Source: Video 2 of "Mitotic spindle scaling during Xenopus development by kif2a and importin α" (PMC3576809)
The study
The authors prepare cytoplasmic extracts from Xenopus laevis embryos at stage 3 (4 cells) and stage 8 (about 4000 cells), arrested in metaphase, and use them to ask how spindle size is set as cells become smaller during the early cleavages.

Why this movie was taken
It is part of the comparison of microtubule dynamics in the two extracts. Purified human centrosomes were added to extract together with Alexa 488-labelled EB1, a protein that binds microtubule plus ends; the signal is shown in grey. There are no intact cells in view. Left panel: stage 3 extract; right panel: stage 8 extract. Images were collected every 2 s; the printed clock runs from 0 to 26 s. Coloured dots and lines are tracking marks added by the authors on four example EB1 comets. A scale bar is drawn in the left panel, but its length is not stated.

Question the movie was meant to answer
How fast do microtubule plus ends grow, and how often are microtubules nucleated from centrosomes, in each of the two extracts?

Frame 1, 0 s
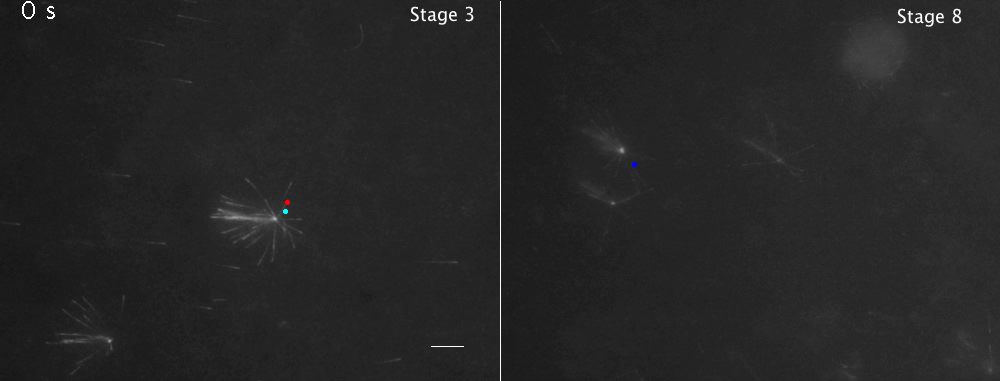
Purified human centrosomes are organising microtubules from frog tubulin in embryo cytoplasm arrested in metaphase. Each centrosome carries γ-tubulin ring complexes that template new microtubules, anchoring minus ends at the centre while plus ends grow outward. EB1 recognises the freshly added, GTP-like lattice at a growing end and falls off as that lattice matures, so each comet reports a polymerising plus end; a shrinking microtubule loses its comet. Comet speed therefore gives growth rate, and the number of comets leaving a centre per unit time gives nucleation rate. Because the centrosomes have a common source, differences should mainly reflect the cytoplasm: its tubulin, growth promoters such as XMAP215, and destabilisers such as kinesin-13s.

Both extracts already support asters. In stage 3, two centrosomes carry many distinct EB1-marked rays, and scattered streaks lie away from them, probably free microtubules. In stage 8, the asters look smaller and fainter, with fewer resolved rays, though focus and background could contribute. Most asters are lopsided, and many stage 3 streaks share that axis, so flow in the sample has probably swept the microtubules. The authors' marks pick out two comets near a stage 3 centrosome and one in stage 8; a single frame cannot yet give either rate.

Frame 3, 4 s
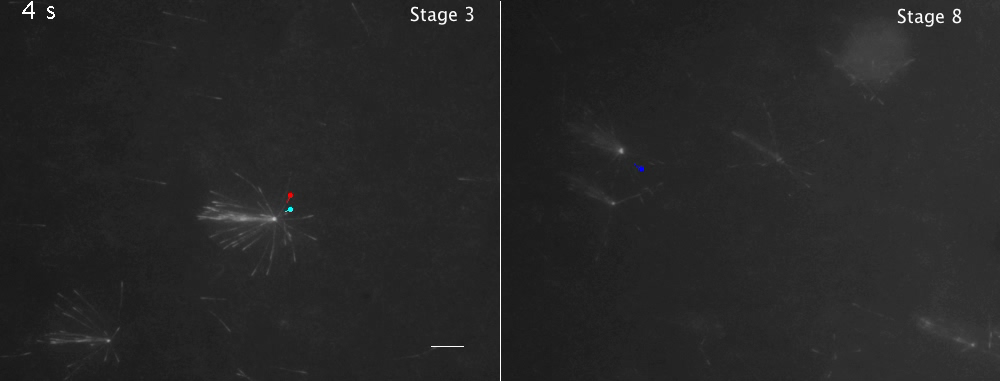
Plus ends are polymerising outward in both extracts while the centrosomes stay nearly still, so the asters widen by tubulin addition rather than by being carried along. The leading front of the central stage 3 aster gains about 0.4 of the scale bar in 4 s and that of the marked stage 8 aster slightly more. The marked stage 8 comet covers about a quarter of the bar, the stage 3 pair about a fifth and a seventh. Slow growth therefore does not obviously explain the smaller stage 8 asters, but the sample is tiny.

Free stage 3 microtubules behave differently. They run both ways along their shared axis, and one EB1 comet beyond the central aster covers about a full bar in 4 s, too far for the growth seen in asters, so its whole microtubule is probably being transported.

In stage 8, comets sharpen generally and a whole aster near the lower edge appears within 2 s, too abruptly for nucleation; the layer is probably coming into focus. Comets also emerge around the rounded body, whose identity is unclear. Nucleation rates cannot yet be compared.

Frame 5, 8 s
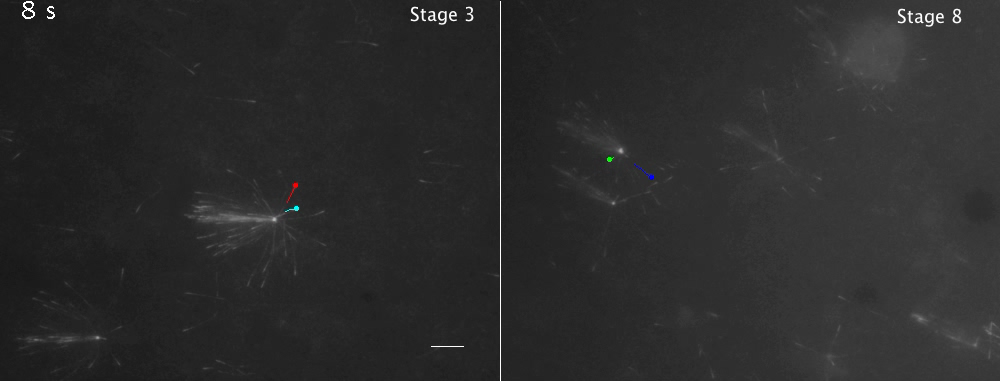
Plus ends keep polymerising in both extracts. The marked stage 8 comet and the faster marked stage 3 comet advance by similar distances, while the second stage 3 comet covers only about half as much. That spread within one extract exceeds the difference between these stages, so growth speed still does not obviously separate them. The slower comet may be growing slowly, or out of the focal plane so that its path looks foreshortened.

Stage 8 centrosomes also supply new growing ends. The authors begin a second track beside the marked centrosome, and in the neighbouring aster a fresh comet appears near the centre behind two older ones on the same line. This probably reflects new nucleation, though regrowth of a shortened microtubule would look alike. Comets around the rounded body move away from it, supporting outward growth.

Transport now shows in two ways in stage 3. The lower centrosome, still until 4 s, shifts along its aster's dense rays by about 0.3 of the bar, mostly after 6 s, adding to its comets' apparent speed. Two free comets beyond the central aster each cover about a full bar, roughly three times the aster fronts, so growth alone cannot easily explain them.

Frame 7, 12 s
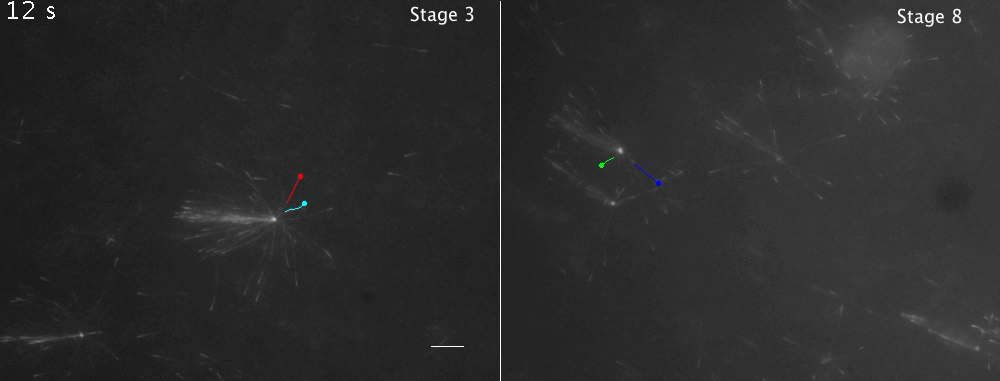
Plus ends keep growing at nearly the same pace in both cytoplasms. All four marked EB1 comets advance by about 0.3 of the scale bar in 4 s, and the leading fronts of the central stage 3 and marked stage 8 asters move a similar distance while their centrosomes hold still. The slower stage 3 comet has caught up in speed, so the earlier spread probably reflected fluctuating growth or a tilted path, not a lasting difference between microtubules.

With growth this similar, aster size probably depends more on nucleation or microtubule lifetime. The central stage 3 aster still carries far more growing ends than the clearest stage 8 asters, but density alone cannot separate those two causes.

More comets radiate around the stage 8 rounded body, and a bright point with dense rays is now clear at its margin, probably another centrosome. The small aster at the lower edge also persists, with a new comet leaving its centre.

In stage 3, the lower centrosome keeps sliding toward its dense rays, by about 0.4 of the bar at a steady pace, and the free microtubules still outrun aster growth more than threefold.

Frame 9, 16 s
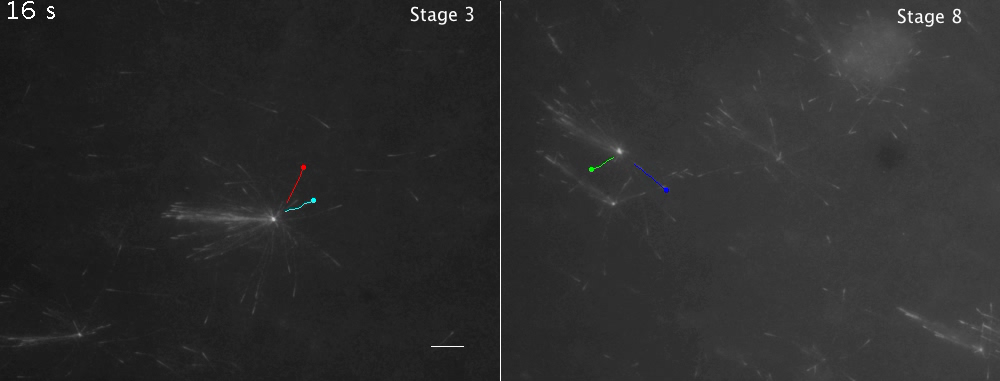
Growth remains steady in both cytoplasms, each plus end adding tubulin about as fast as before. The four marked EB1 comets again advance by roughly 0.3 of the scale bar in 4 s, the stage 8 pair slightly further this time. That small edge could be fluctuation or path tilt, and four comets cannot settle it. The centrosomes of the marked asters hold still, so these movements report polymerisation rather than transport.

Stage 8 centrosomes clearly still supply growing ends: below the marked aster, comets that sat close to the neighbouring centrosome at 12 s move outward on separate paths. In stage 3, the rays leaving the central aster overlap too densely for individual departures to be counted by eye.

Between two stage 8 asters, comets travel toward each other along nearly the same line, so their microtubules are probably coming into antiparallel overlap. In spindles such overlaps are substrates for kinesin-5, but neither centrosome visibly shifts in response here.

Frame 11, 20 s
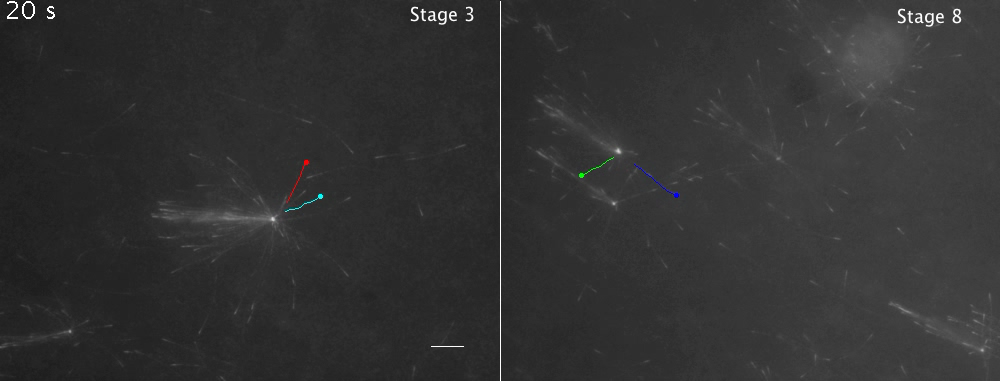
Some stage 3 microtubules are still moving as well as growing. Two free EB1 comets above the central aster follow curved paths for roughly a full scale bar in 4 s, about three times the advance of the main asters' fronts. The follower's faint trailing part advances along the same curve, by roughly 0.6 of the bar, so the whole filament appears to travel. Dynein stuck to the glass could be responsible, since surface-bound dynein is known to glide microtubules plus end first; local flow is the alternative. The lower stage 3 centrosome also drifts again along its dense rays, mainly after 18 s. Free comets are therefore unsafe growth gauges here.

Plus ends anchored in asters remain steadier. The marked stage 8 pair and the leading fronts in both extracts cover about a third of the bar, while the stage 3 pair covers about a sixth and just under a quarter. Because other stage 3 ends keep pace, this is probably fluctuation or path tilt.

On the central stage 3 aster, fresh comets follow an older one out from the centrosome, consistent with continuing nucleation. In stage 8 the number of distinct comets rises by about a fifth at steady sharpness, so more growing ends probably occupy this layer.

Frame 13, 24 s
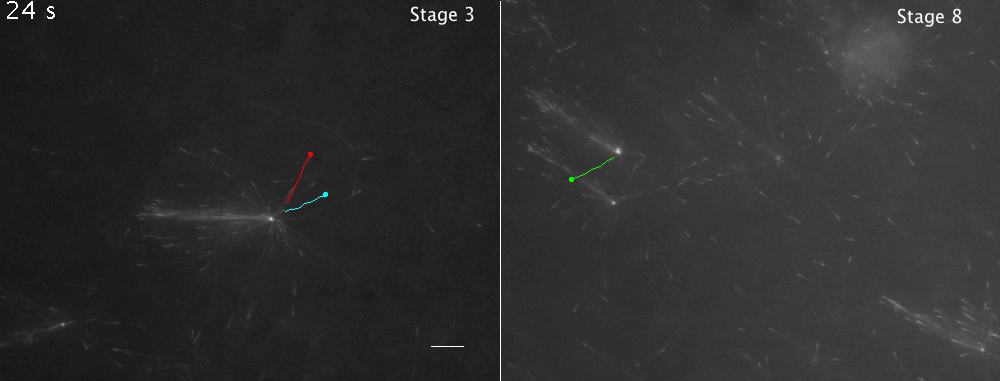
All four tracked plus ends are still growing. One stage 8 mark stops at 22 s, but at 24 s a distinct EB1 comet lies just ahead on the same line, trailing back along the marked path. Its tubulin cap has evidently survived; the tracking ended, not the growth.

That end and the other marked stage 8 end each cover about a third of the bar in 4 s, while the stage 3 pair covers about a quarter and a sixth. Part of that gap is drift: the central stage 3 centrosome now slides away from those comets, toward its dense rays, and the lower one moves about 0.3 of the bar the same way. Leading fronts on the densest sides still advance similarly in both extracts, so a real difference in growth rate remains unproven.

The leading fast free microtubule keeps gliding, bending past the central aster while nearby rays stay radial. Its follower takes the same curve, and its faint rear end moves along it too, so whole filaments travel. This favours surface-bound motors, perhaps dynein, over local flow.

Stage 8 gains still more distinct comets at unchanged sharpness, so its population of growing ends is probably rising.

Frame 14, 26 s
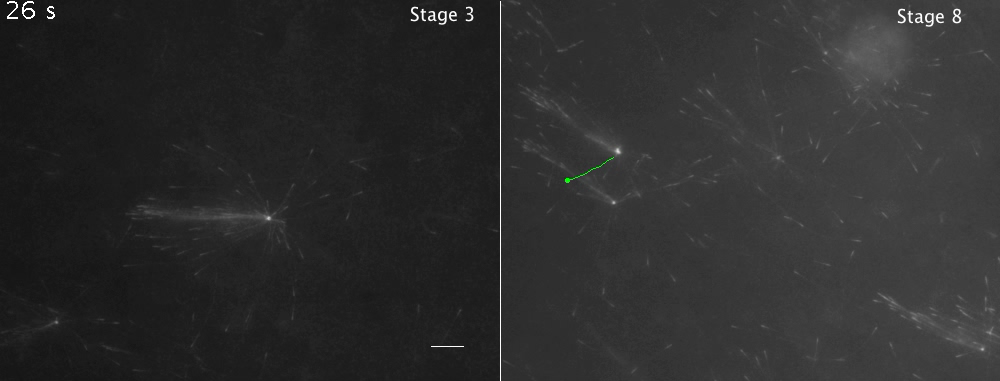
Plus ends still grow in both cytoplasms as the movie closes. The two tracked stage 3 ends lose their marks, but EB1 comets lie just ahead of both last positions, so tracking ended without catastrophe. The stage 8 end whose mark ended earlier advances by nearly a fifth of the scale bar in 2 s, and the one still marked by about an eighth. None of the four tracked ends is therefore seen to stop.

Motion of whole microtubules still adds to stage 3 comet speeds. Both centrosomes slide toward their dense rays, the lower one by about a fifth of the bar. The two fast free microtubules cover roughly 0.7 of the bar, the leader now curving back toward the central aster, which still favours gliding by surface-bound motors.

Younger comets follow the formerly marked stage 3 ends outward, supporting continued nucleation. Stage 8 now shows more distinct comets across its field than stage 3, although its individual asters remain sparser; ends may also enter from neighbouring asters or other depths. The movie thus suggests similar growth rates, but frames this crowded cannot give nucleation rates by eye.

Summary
Centrosomes template microtubules with minus ends held near the centre, while plus ends add tubulin outward; EB1 marks them only while they grow. Both metaphase cytoplasms support this throughout. From 0 to 26 s, the leading front of the central stage 3 aster moves from about 1.9 to 4.3 scale bars from its centrosome, and that of the marked stage 8 aster from about 1.4 to 3.5. Each gains more than two bars, so the asters are still expanding rather than at steady length. New comets follow older ones in both extracts, consistent with continuing nucleation.

Stage 8 changes most in number: its field starts blurred and nearly empty and fills with comets. Improving focus explains part of this up to about 8 s. From 16 to 26 s comet sharpness and brightness hold steady while distinct comets still rise about 1.5-fold; stage 3 shows no comparable rise.

Transport adds to polymerisation in stage 3. The lower centrosome drifts by about 1.7 bars over the movie, the central one slightly, mainly after 20 s, and some free microtubules run unusually fast from the first seconds onward. The stage 8 asters near the marked tracks stay nearly fixed.

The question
The movie answers the question partly. Growth is similar: over 20 s the marked stage 3 ends cover roughly 1.1 and 1.3 scale bars, and the stage 8 ends about 1.6 (one from 0 to 20 s, the other scaled from 8 to 26 s). The leading fronts, corrected for centrosome drift, lean slightly the other way. Four tracks and opposite trends show no consistent difference, and without a bar length I cannot give µm/min. None of the four tracked ends is seen to stop; comets continue beyond the marks that end early.

Nucleation frequency is not answered. The central stage 3 aster shows more growing ends than any clear stage 8 aster, yet the stage 8 field holds more comets overall by the end. Crowding, early focus change, ends entering from other asters or depths, and unknown microtubule lifetimes prevent a rate per centrosome. Automated tracking of many asters is needed.

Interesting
1. Aster fronts advance almost steadily for 26 s, and tracing them back puts their start about 15 to 25 s before the movie. Microtubules may have begun growing nearly together, so stage 3's larger starting size could be only a head start of a few seconds. In the companion tubulin movie, taken after about 5 min, asters change little in extent over 2 min, so this movie may show an earlier phase. Confidence is low to moderate, because the fronts may contain different comets and some sliding. Imaging from the moment of mixing or warming would test it.

2. Comets move away from the stage 8 rounded body, increasingly from 8 to 26 s. A bright point with dense rays lies at its margin by 10 s, probably a centrosome, which could supply some of them. Comets also leave other parts of the margin, so chromatin promoting nucleation through RanGTP, a membrane remnant or a hidden aster remain possible. Outward growth is fairly certain, its cause is not. DNA and γ-tubulin labels, then Ran inhibition, would separate these.

3. Stage 3 centrosomes slide toward their dense rays, and some free microtubules glide about three times faster than aster fronts advance. The rear of one follows its tip along the same curve from about 14 to 24 s, so the filament itself moves. Glass-bound dynein would drive microtubules plus end first, fitting both. In interphase frog egg extract, dynein adsorbed to bare glass slides microtubules outward without moving aster centres, whereas dynein deliberately anchored there moves whole asters (PMC7759381), so the centrosome drift is the less certain part. Confidence is moderate; flow remains possible. Dynein inhibition, passivated glass and tracer beads would test it.

